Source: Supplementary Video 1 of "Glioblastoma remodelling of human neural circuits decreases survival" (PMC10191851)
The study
The authors record brain activity in patients with glioblastoma, take biopsies from tumour regions with high (HFC) or low (LFC) functional connectivity to the rest of the brain, measured by magnetoencephalography, and compare how cells from these regions interact with neurons in culture and in mice.

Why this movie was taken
It is the HFC case in a set of organoid co-cultures; companion movies show LFC cells without and with added thrombospondin-1. Patient-derived HFC glioma cells labelled with RFP (red) were added to an organoid of human neurons labelled with GFP (green), made from WTC11 iPS cells by inducing NGN2 and differentiated for 14 days. No drug or added protein is mentioned for this condition. Single panel, live spinning-disc confocal, 10× objective. The methods give one image every 10 min for 6 h from the start of co-culture, but the file has 73 frames, so the real frame interval is uncertain. No clock or scale bar is seen in the frames checked.

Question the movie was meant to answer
How do HFC glioma cells behave around a neuron organoid over time, and where are they relative to it?

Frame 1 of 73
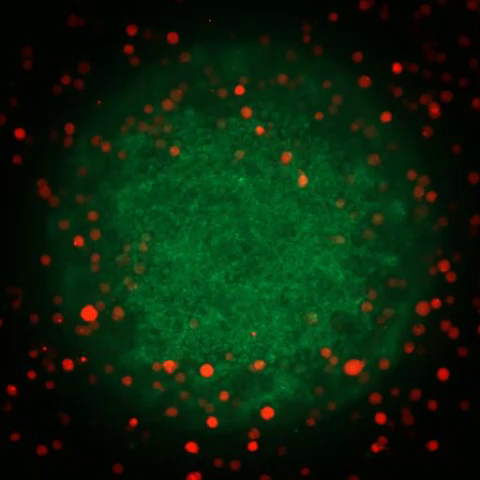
The system pairs a ball of human neurons with glioma cells from a tumour region strongly connected to the patient's brain activity. NGN2 drives the iPS cells directly into a mostly excitatory neuronal fate, and after 14 days the GFP-labelled neurons have knitted a dense core, where a fine mesh, probably of neurites packed among cell bodies, fills the organoid. In other work, neurons feed gliomas through activity-dependent secreted factors such as neuroligin-3 and through synapses onto tumour cells (PMC10632140), while glioma cells extend long processes to invade and can raise neuronal excitability. The experiment asks whether HFC cells settle on, move toward or enter this neuronal tissue. Of the two companion movies, one shows LFC cells alone and the other LFC cells with added thrombospondin-1, so together they test whether this synapse-promoting secreted protein matters.

At this point the two populations have met but barely integrated. The RFP-labelled glioma cells are nearly all round and mostly single, with no clear long processes, as expected of freshly dissociated cells that have not yet spread or attached firmly. They lie in the surrounding medium and across the organoid's rim, with few over its centre. Those overlapping the neurons may rest above or below them, since differing focus shows several depths, so overlap does not yet mean invasion.

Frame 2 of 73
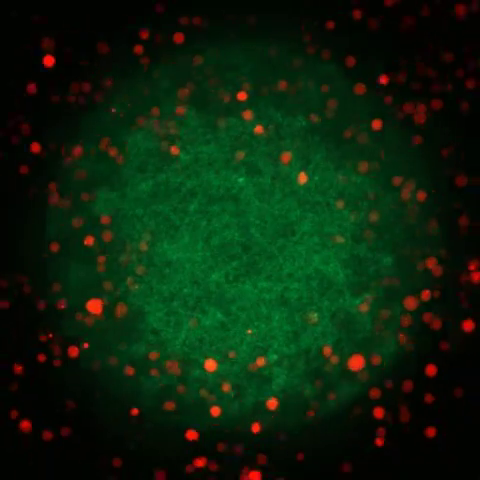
The glioma cells have begun gathering toward the neurons, but the pattern looks more like carriage than crawling. Cells on opposite sides of the organoid all shift inward, the outer ones by about a cell diameter or more and those nearer the core by less. Several cells over the core hardly move, and the neuronal mesh keeps its place and texture, so neither stage drift nor organoid shrinkage explains the convergence.

The moving cells remain round without clear processes, and neighbouring pairs travel together. If frames are 5 to 10 minutes apart, this is also fast for glioma migration, which in other work is usually tens of micrometres per hour. Probably, freshly added cells are settling or rolling down a curved well, or riding a flow in the medium. A neuron-derived attractant remains possible, but would not readily explain such coordinated motion. The near-stationary cells over the core may have attached, or may simply lie where the inward movement is weakest; invasion is not yet shown.

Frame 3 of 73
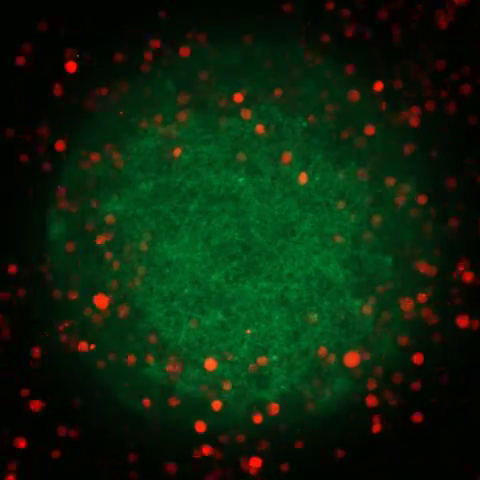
The glioma cells keep converging on the organoid from all sides, and new ones enter from beyond the field, so the rim is being supplied from a wider pool. The outermost cells advance by up to about two cell diameters in this single interval. Those over the rim move roughly one diameter or less, and several over the neuronal core hardly move for a second interval.

The cells still look round, without clear processes, and neighbours keep their spacing as they travel, including a large bright cell with its dimmer companions and a cell paired with a small fragment. This continues to favour passive transport, by settling on a curved well or by flow, over crawling. Slowing near the neurons could mean that cells reach the flatter well bottom, or that they touch and stick to the organoid; probably both contribute. The neuronal mesh stays in place and undisturbed, so the gathering brings the cells within reach of neurites and their secreted factors without yet showing attraction or invasion.

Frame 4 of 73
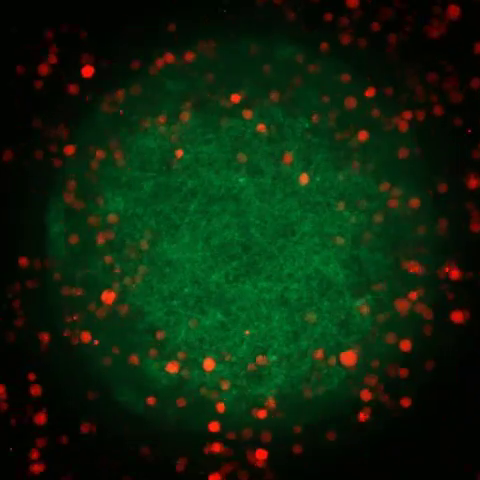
The glioma cells are still being gathered onto the organoid rim from all sides, and the graded pattern holds. Cells well outside advance by roughly one to two diameters, those over the rim by half to one, and the few over the neuronal core by almost nothing for a third interval. More cells enter from beyond the field.

The travelling cells stay round without clear processes. The cell paired with a small fragment moves with it, but the fragment has swung partly around the cell, so the pair may be tumbling. Some rim cells near this pair also drift along the edge as well as inward. Both fit settling or flow better than crawling straight up an attractant gradient.

One dim cell over the rim now appears much brighter and sharper, probably because it has moved into focus, a sign that cells are still changing depth. The neuronal mesh is undisturbed, so firm adhesion and invasion remain unproven.

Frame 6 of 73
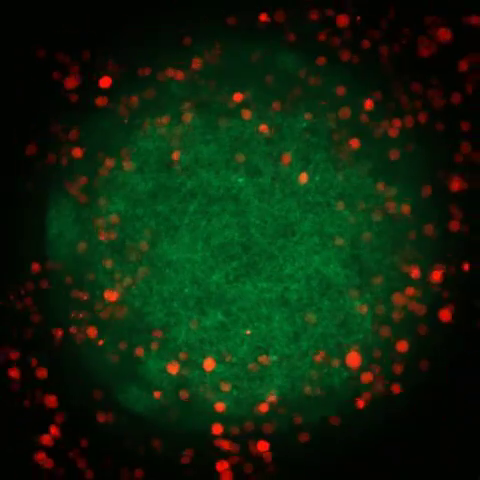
The glioma cells keep converging, but the supply to the rim is slowing. Outer cells now advance about one and a half diameters over two intervals, compared with one to two per interval before. Rim cells move about half a diameter to one over the same period, and most of those over the neuronal core stay put. A waning flow or settling could explain this, as could cells reaching flatter ground or sticking.

As faster arrivals catch up with slower cells, the rim becomes more crowded. One rim cell closes to near contact with the very large bright cell at the core's edge, which shifts outward by about a quarter of its diameter and then stops. That opposes the inward drift, so it is probably being jostled or beginning its own movement; one small step cannot distinguish these.

The cell-fragment pair swings further around while still drifting, so that cell is not firmly anchored. The glioma cells remain mostly round and the neuronal mesh intact, with no invasion shown.

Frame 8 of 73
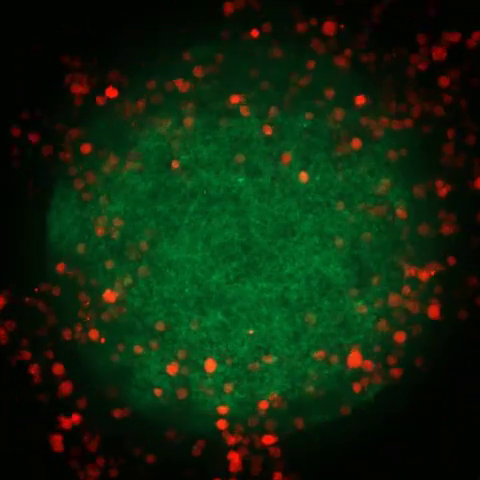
The glioma cells are still being brought toward the neurons, but the inflow goes on weakening and contact between glioma cells is becoming a larger part of the behaviour. Outer cells advance about one to one and a half diameters over two intervals, roughly a sixth to a quarter less than over the previous two, and cells over the rim slow by nearly half. The supply is tapering without stopping; individual cells still arrive, and one reaches the organoid's edge after travelling two diameters. A decaying flow or cells running out of slope would both produce this.

At the rim, two bright cells close up and join a neighbour as a compact, irregular cluster. Elsewhere, the cell beside the very large bright one slides round its flank and now touches it. That large cell barely shifts, making jostling more likely than migration as the cause of its earlier step. Crowding probably causes the touching; adhesion would need the clusters to stay together. The cluster's angular outline could be overlap or early spreading.

The cell-fragment pair has almost stopped, as have most cells over the core, consistent with attachment or a resting place. The neuronal mesh is intact, without clear invasion.

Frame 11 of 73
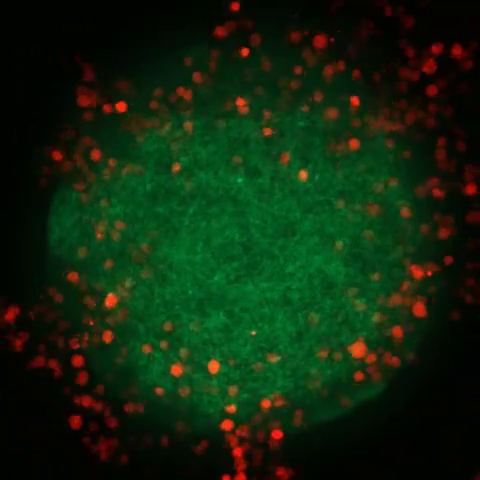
The glioma cells are still being delivered to the organoid, but the transport continues to weaken. Many outer cells advance about one and a half to two diameters over three intervals, well below the opening pace. New cells still enter, including a radial file feeding one side of the rim. Several cells over the neuronal core barely move.

The neuronal tissue itself now turns slightly, by about one degree, enough to carry whatever rests on its rim about a third of a cell diameter sideways. The very large bright cell and its touching neighbour, along with other nearby cells, shift together by roughly half a diameter, mostly along the edge and in the same sense. Part of this shared step is therefore probably the organoid carrying its cells, with drift or crowding adding the rest; independent crawling is not needed. The cell-fragment pair at the rim moves by about a diameter, more than the turning explains, so its near-stop in my last note was a pause rather than attachment.

Elsewhere, one bright cell catches up with a slower cell nearer the core and touches it, while loose outer clumps rearrange, suggesting weak adhesion. Cells remain mostly round, and the intact neuronal mesh offers no sign of invasion.

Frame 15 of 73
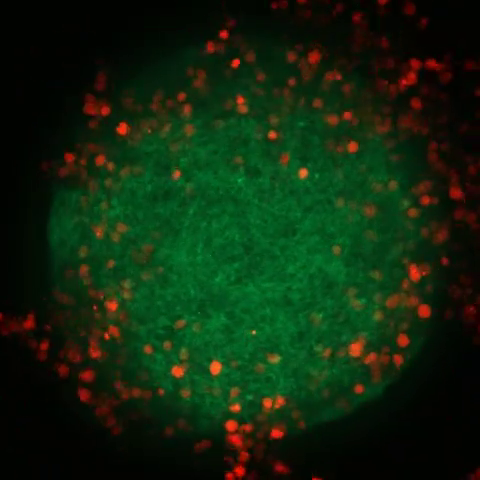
Delivery to the rim continues: outer glioma cells advance about one to two and a half diameters over four intervals, and loose cells outside one side of the organoid draw up against the rim as clumps. In one rim sector, however, several round cells slip half to one diameter outward. A uniform neuronal attractant would not readily explain this. Cells could be rolling off the organoid's curved flank while others roll down the well toward it, or following a local current; either would collect them at the rim.

The first hint of active behaviour comes from single cells. A dim cell over the neuronal core moves about one diameter inward and becomes elongated, while its round neighbours barely shift. A brighter rim cell turns angular and briefly shows short points. These probably reflect early attachment and cytoskeletal protrusion, although overlapping cells or debris could mimic the points. Most cells remain round, the mesh is intact, and depth is unresolved, so invasion is still unproven.

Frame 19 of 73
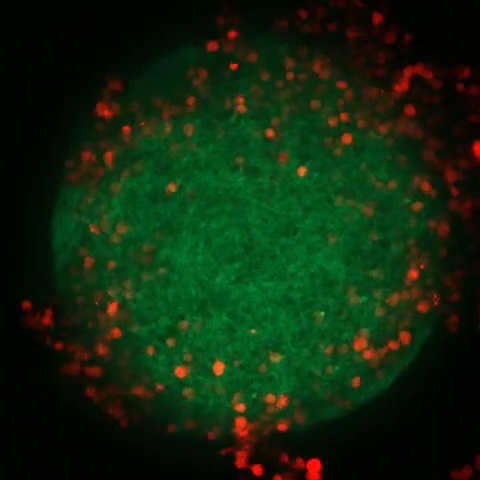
The glioma cells are beginning to arrive as groups as well as single cells. Just outside one side of the rim, a loose row draws into a continuous arched cord that persists as it drifts inward by less than a diameter. On the opposite side, a clump advances about one and a half to two diameters, while large clumps enter from beyond the field. Cadherin-type adhesion or sticky material from the dissociated tissue could hold them together, or the same flow could simply be packing them; the frames cannot tell which, nor whether the contacts are getting stronger.

One round cell over the neuronal core moves steadily by more than a diameter while several neighbours barely shift and the mesh beneath hardly moves. That favours active crawling more than shared flow does, although rolling remains possible. Its path runs mostly around the core and only slightly toward the centre, so it gives little support for directed attraction. Nearby, dim cells come to look joined by a band, either an early process or overlap.

At the far rim, a scatter of tiny RFP-labelled particles appears, perhaps from a damaged cell. Most cells remain round, and the intact neuronal mesh still shows no clear invasion.

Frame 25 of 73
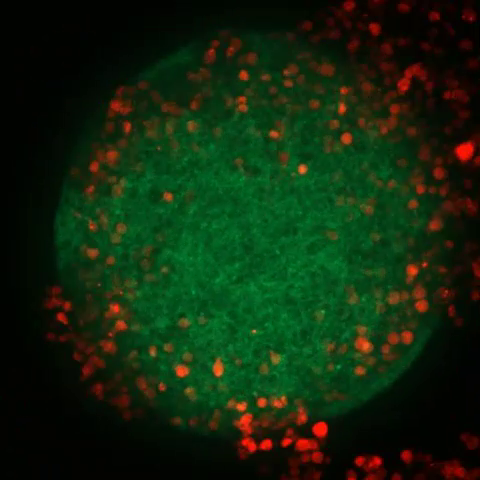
The glioma cells are still being delivered, increasingly as clumps, but their adhesion to one another remains changeable. Along one flank a clump draws in by about two diameters to the organoid's edge, and a very bright outer body travels roughly three over six intervals to reach the rim cluster. More clumps follow from outside.

At the rim, a chain comes apart: one cell tucks against or over its large neighbour, while the others separate. The arched cord shortens into a compact bend. These contacts probably form and break as cells jostle, with some clumps cohering.

Over the neuronal core, the cell that had been moving on its own shifts almost another diameter while others stay put, again favouring crawling; it continues around the core rather than toward its centre. Another stays in place but gains a blunt point directed inward, probably an early protrusion. The band between dim cells is no longer clear, so overlap is likelier than a process. The mesh remains intact, without demonstrated invasion.

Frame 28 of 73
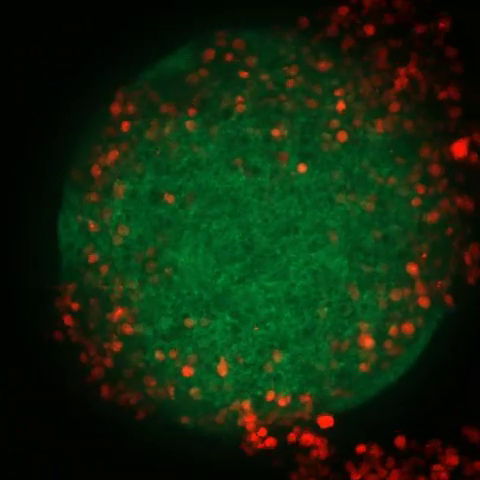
The organoid and the glioma cells on it turn together slightly, by about one degree and mostly in a single interval. Cells over opposite flanks shift up to about half a diameter in the same rotational sense, largely keeping their spacing, while those near the centre barely move. The neuronal mesh and a bright segment of the rim move the same way, so the tissue itself is turning, probably by gentle rolling, and a circulating flow carrying only the glioma cells is not enough. Many of these glioma cells are therefore resting on or weakly held by the neurons.

Delivery from outside continues on top of this: nearby clumps advance by about a half to one and a half diameters, and the arched cord loosens into an irregular cluster.

At one rim, a dim cell progressively lengthens into a tapered body between two brighter round cells, probably early spreading and protrusion, though overlap could mimic it. The inward-pointing cell keeps its point, which supports a real shape change. Invasion remains unproven.

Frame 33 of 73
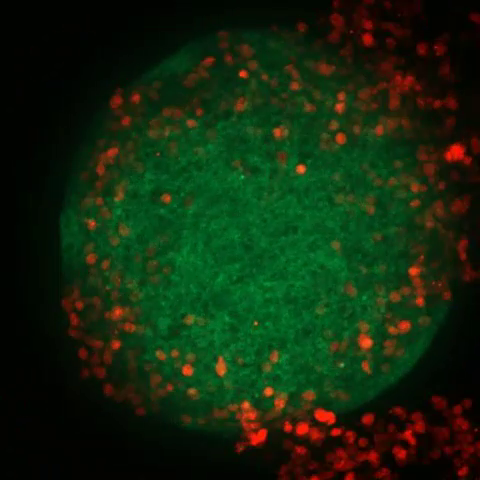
Glioma cells are still being supplied unevenly from outside, while those already on the neurons increasingly hold position and a few change shape. Beside one flank, a broad field of cells closes on the rim, and one bright cell travels about three diameters, moving faster later in the interval. The inflow far from the organoid, which had been dwindling, roughly doubles its pace here, so a fresh batch of cells is being carried in on top of a decaying general supply. Cells in this field remain round and travel together, again favouring settling or flow.

At the rim, several bright cells merge into a compact cluster and stay together, probably through local adhesion. The very bright body nearby becomes two-lobed, more likely clumped or overlapping cells than division.

Near the large, stationary bright cell, a smaller round cell lengthens and keeps that shape; the inward-pointing cell also keeps its point. Both suggest early attachment and cytoskeletal remodelling on the neurons. Shared turning does not clearly continue, the mesh is undisturbed, and without depth information invasion remains unproven.

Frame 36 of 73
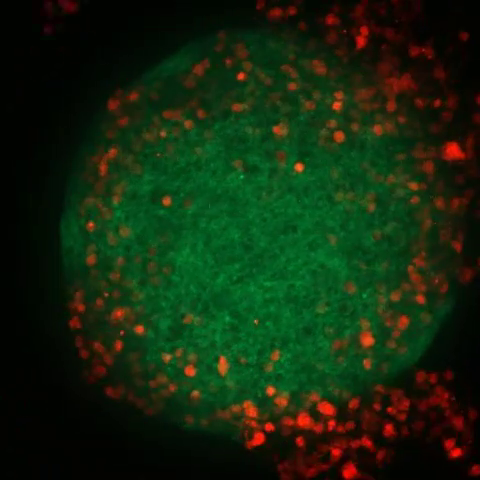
The glioma cells are closing the remaining gap along one flank of the organoid, with supply clearly faster outside than on the neurons. The loose field there sweeps in by roughly one and a half to two and a half diameters, and its leading cells come up against or just outside the rim. They stay mostly round and travel together, while new clumps enter from other sides, which still favours settling or flow over crawling. The two-lobed bright body moves inward by less than a diameter, and the large bright cell hardly shifts, probably held by contact with the neurons.

Shape changes are less stable than I suggested: the small lengthened cell beside that large one has shortened again, so it was not lasting spreading. The inward-pointing cell stays elongated. Near another part of the rim, a compact bright cell dims and draws out, briefly with a curved tip; early protrusion, membrane damage or overlapping cells could each produce this. The neuronal mesh looks undisturbed, and invasion remains unproven.

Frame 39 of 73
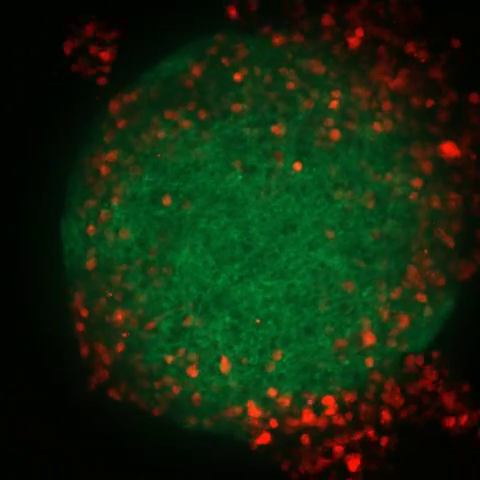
The glioma cells are now arriving as a multicellular raft, while the organoid and the cells on it again turn slightly together. A loose clump of more than a dozen cells enters opposite the most crowded flank and travels roughly three diameters toward the rim, fast at first and then more slowly, without fully dispersing. Weak adhesion or shared drift could hold it together. The crowded field also advances by about one and a half to two and a half diameters, and its front reaches the neurons.

Around the organoid, cells shift by up to half a diameter in one rotational sense, and part of the neuronal rim follows. This strengthens gentle rolling with attached or resting glioma cells, so the turning I thought had faded is probably intermittent.

One round cell over the neurons abruptly dims and lengthens, with a faint inward streak about three diameters long. It may be extending a process, but rupture and RFP loss, or overlap, are alternatives. Invasion remains unproven.

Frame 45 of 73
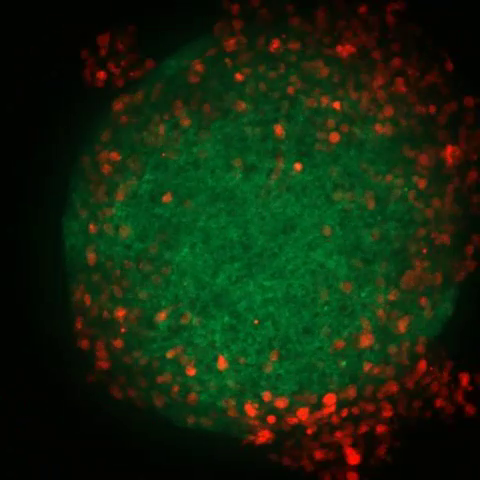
The glioma cells have closed the gap along the crowded flank, and a few cells on the neurons now move in ways that passive delivery explains poorly. The dimmed, lengthened cell advances about one diameter along the line of its inward streak and brightens again, while nearby cells move much less. As its body comes forward, the streak shortens to a stubby tapered process still pointing inward. This weakens my rupture alternative, because the RFP is retained, and fits a leading process followed by the cell body, as in glioma migration elsewhere (PMC5293275). Nearer the core, a dim cell draws out inward into a faint streak, probably a similar protrusion.

Under them the organoid turns back by a little under one degree, opposite to its earlier turning, so it is rocking and not rolling steadily one way.

Around it, delivery continues. The raft advances about two diameters, still mostly together, and its leading edge reaches the organoid's margin. Cells on the crowded flank overlap the previously bare notch in the rim, and more arrive at other sides. Most cells on the neurons stay round and hold position, the mesh is intact, and invasion remains unproven.

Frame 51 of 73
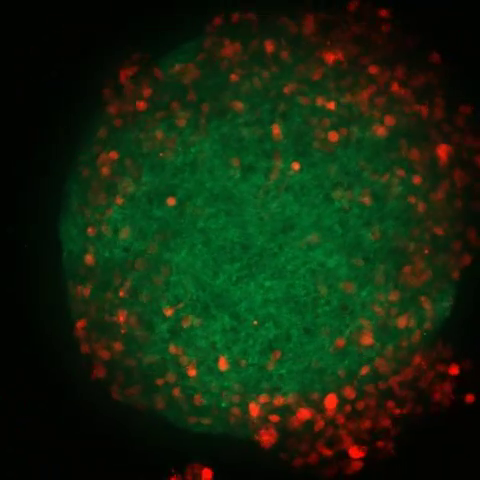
The supply of glioma cells is becoming a collar of cells pressed against the organoid, while more of the cells resting on the neurons show individual activity. The raft drifts inward another two to three diameters and now overlaps the margin, still as a loose group. The crowded flank packs more closely against the rim, and a fresh clump enters from outside, so passive delivery continues.

Over the neurons, the cell that had followed its leading process is now bright and round, shifts inward by about another half to one diameter, and keeps a thin process toward the core. A process held in front of a body that steps after it makes this the clearest case of active migration so far. Nearer the centre, a compact cell that had long kept its place dims, lengthens and moves inward by one to two diameters while its neighbours barely shift. Both fit attachment followed by actin-driven crawling, perhaps along neurites; the dimming could also mean a change of depth. The faint inward streak from my last note persists, supporting a real process.

On the crowded flank, a spindle shape along the rim appears and then fades, so it may be overlap. Most cells remain round, and invasion is still unproven.

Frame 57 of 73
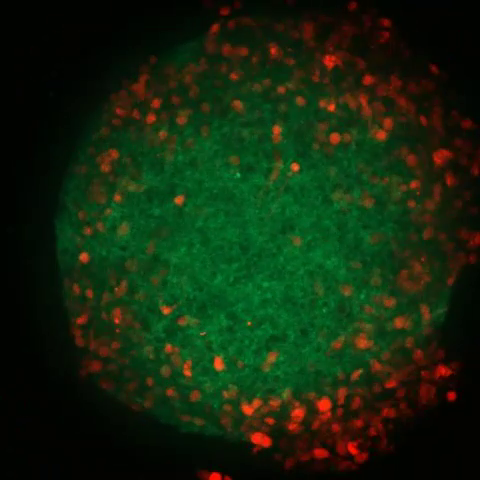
The collar of glioma cells is tightening and the cells in it are beginning to change shape, while a few cells over the neurons keep moving on their own. The organoid and its attached cells rock to and fro, ending about one degree from where they began, which is up to half a diameter at the rim. Against that, a round cell on one flank moves steadily inward by nearly a diameter while rim cells beside it shift outward, so neither shared turning nor inflow explains it; crawling is likelier. The lengthened cell nearest the centre jumps inward, slows and rounds up, roughly one and a half diameters in all. This stretch-and-release pattern resembles the saltatory migration described in gliomas elsewhere (PMC5293275). The migrating cell's thin process now looks shorter while its body stays put, so such extensions are probably exploratory; the faint inward streak persists.

In the crowded flank, several cells become angular or elongated and one bright round body turns ragged, probably early spreading, though squeezing or damage could contribute. An outer round cell and a clump opposite still drift in, and invasion remains unproven.

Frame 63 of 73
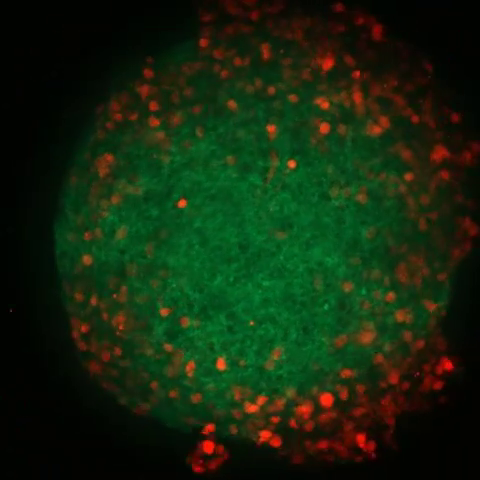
The lengthened cell nearest the organoid's centre probably goes through a second stretch-and-advance cycle. After rounding up it barely moves for about four intervals, then abruptly dims, draws out and steps inward, about one and a half diameters in all, well beyond what cells around it do. This repetition strengthens the saltatory-crawling reading, perhaps along neurites, although dimming could also mean a change of depth.

Other protrusions remain changeable: the faint inward streak persists but looks shorter, and a cell nearer one flank loses its short curved extension, consistent with exploratory processes.

The organoid and its attached cells turn together by more than one degree, back the other way from their last net shift, mostly by up to half a diameter at the rim. Movement of that size around the rim is therefore not crawling, and the alternation fits loosely held tissue being rocked. Delivery continues: a clump travels two to two and a half diameters, rearranges into a ring-like group while staying together, and its leading cell touches the rim. More cells enter opposite, and the outer round cell joins the crowded flank. Most cells remain round, the mesh is intact, and invasion remains unproven.

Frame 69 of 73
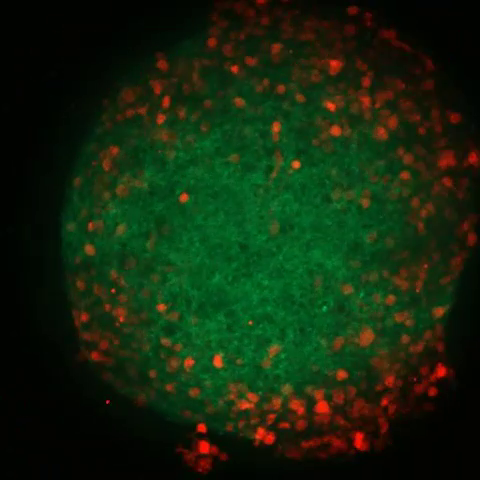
The organoid and its glioma cells turn together more clearly than before, by about two degrees and in the opposite sense to their last turn, while delivery from outside nearly ceases within view. Cells near opposite rims move about one diameter in the same rotational sense, those near the middle move less, and small bright GFP landmarks shift with them. This supports rocking of the tissue with cells resting on or attached to it, rather than a current carrying glioma cells alone.

The former ring-like clump collapses into a compact mass at the rim and stops advancing, probably held by contact and cell-cell adhesion. In the crowded collar, a large round cell becomes pointed and shifts slightly outward; squeezing could explain this as well as spreading.

The cell nearest the centre reorients and moves nearly another diameter, against its neighbours' drift, then settles. Its new course slants past the centre, so it ends about as close to the centre as before or slightly closer. That supports active crawling and shows a cell changing direction on the tissue, without either a clear approach to a central source or a retreat from it. The inward streak persists, and the cell behind it lengthens toward it. Invasion remains unproven.

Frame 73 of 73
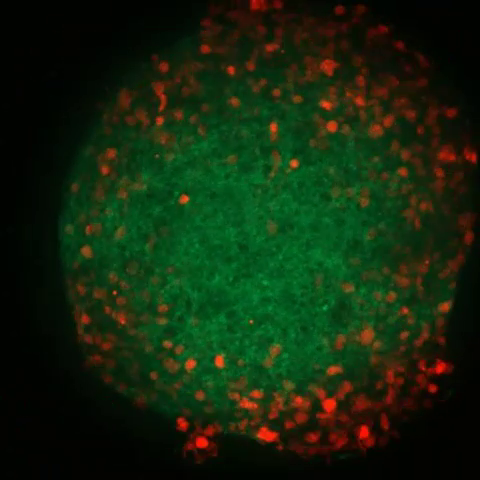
At the end, the glioma cells form a dense collar on the organoid's margin and remain sparse over its core, with a few actively remodelling on tissue that still rocks. The organoid swings back by about one degree, carrying opposite rims about a third of a diameter in the sense opposite to the last turn. Against that drift, a round cell near the crowded flank sends out a short point, lengthens behind it and moves nearly a diameter, slanting about as much toward the core as along the rim. This is among the best evidence for attachment and crawling, though one short oblique step does not show attraction to the core. On the opposite side, a rim cell stretches into a curved spindle, probably spreading, though overlap is possible.

The late-arriving clump draws closer to the rim, while one member slides about one and a half diameters along it, so its contacts still allow rearrangement. The inward streak persists.

Passive gathering, adhesion and limited crawling together best explain the final arrangement. Without depth, rim accumulation is shown but invasion is not; the role of thrombospondin-1 needs the companion movies.

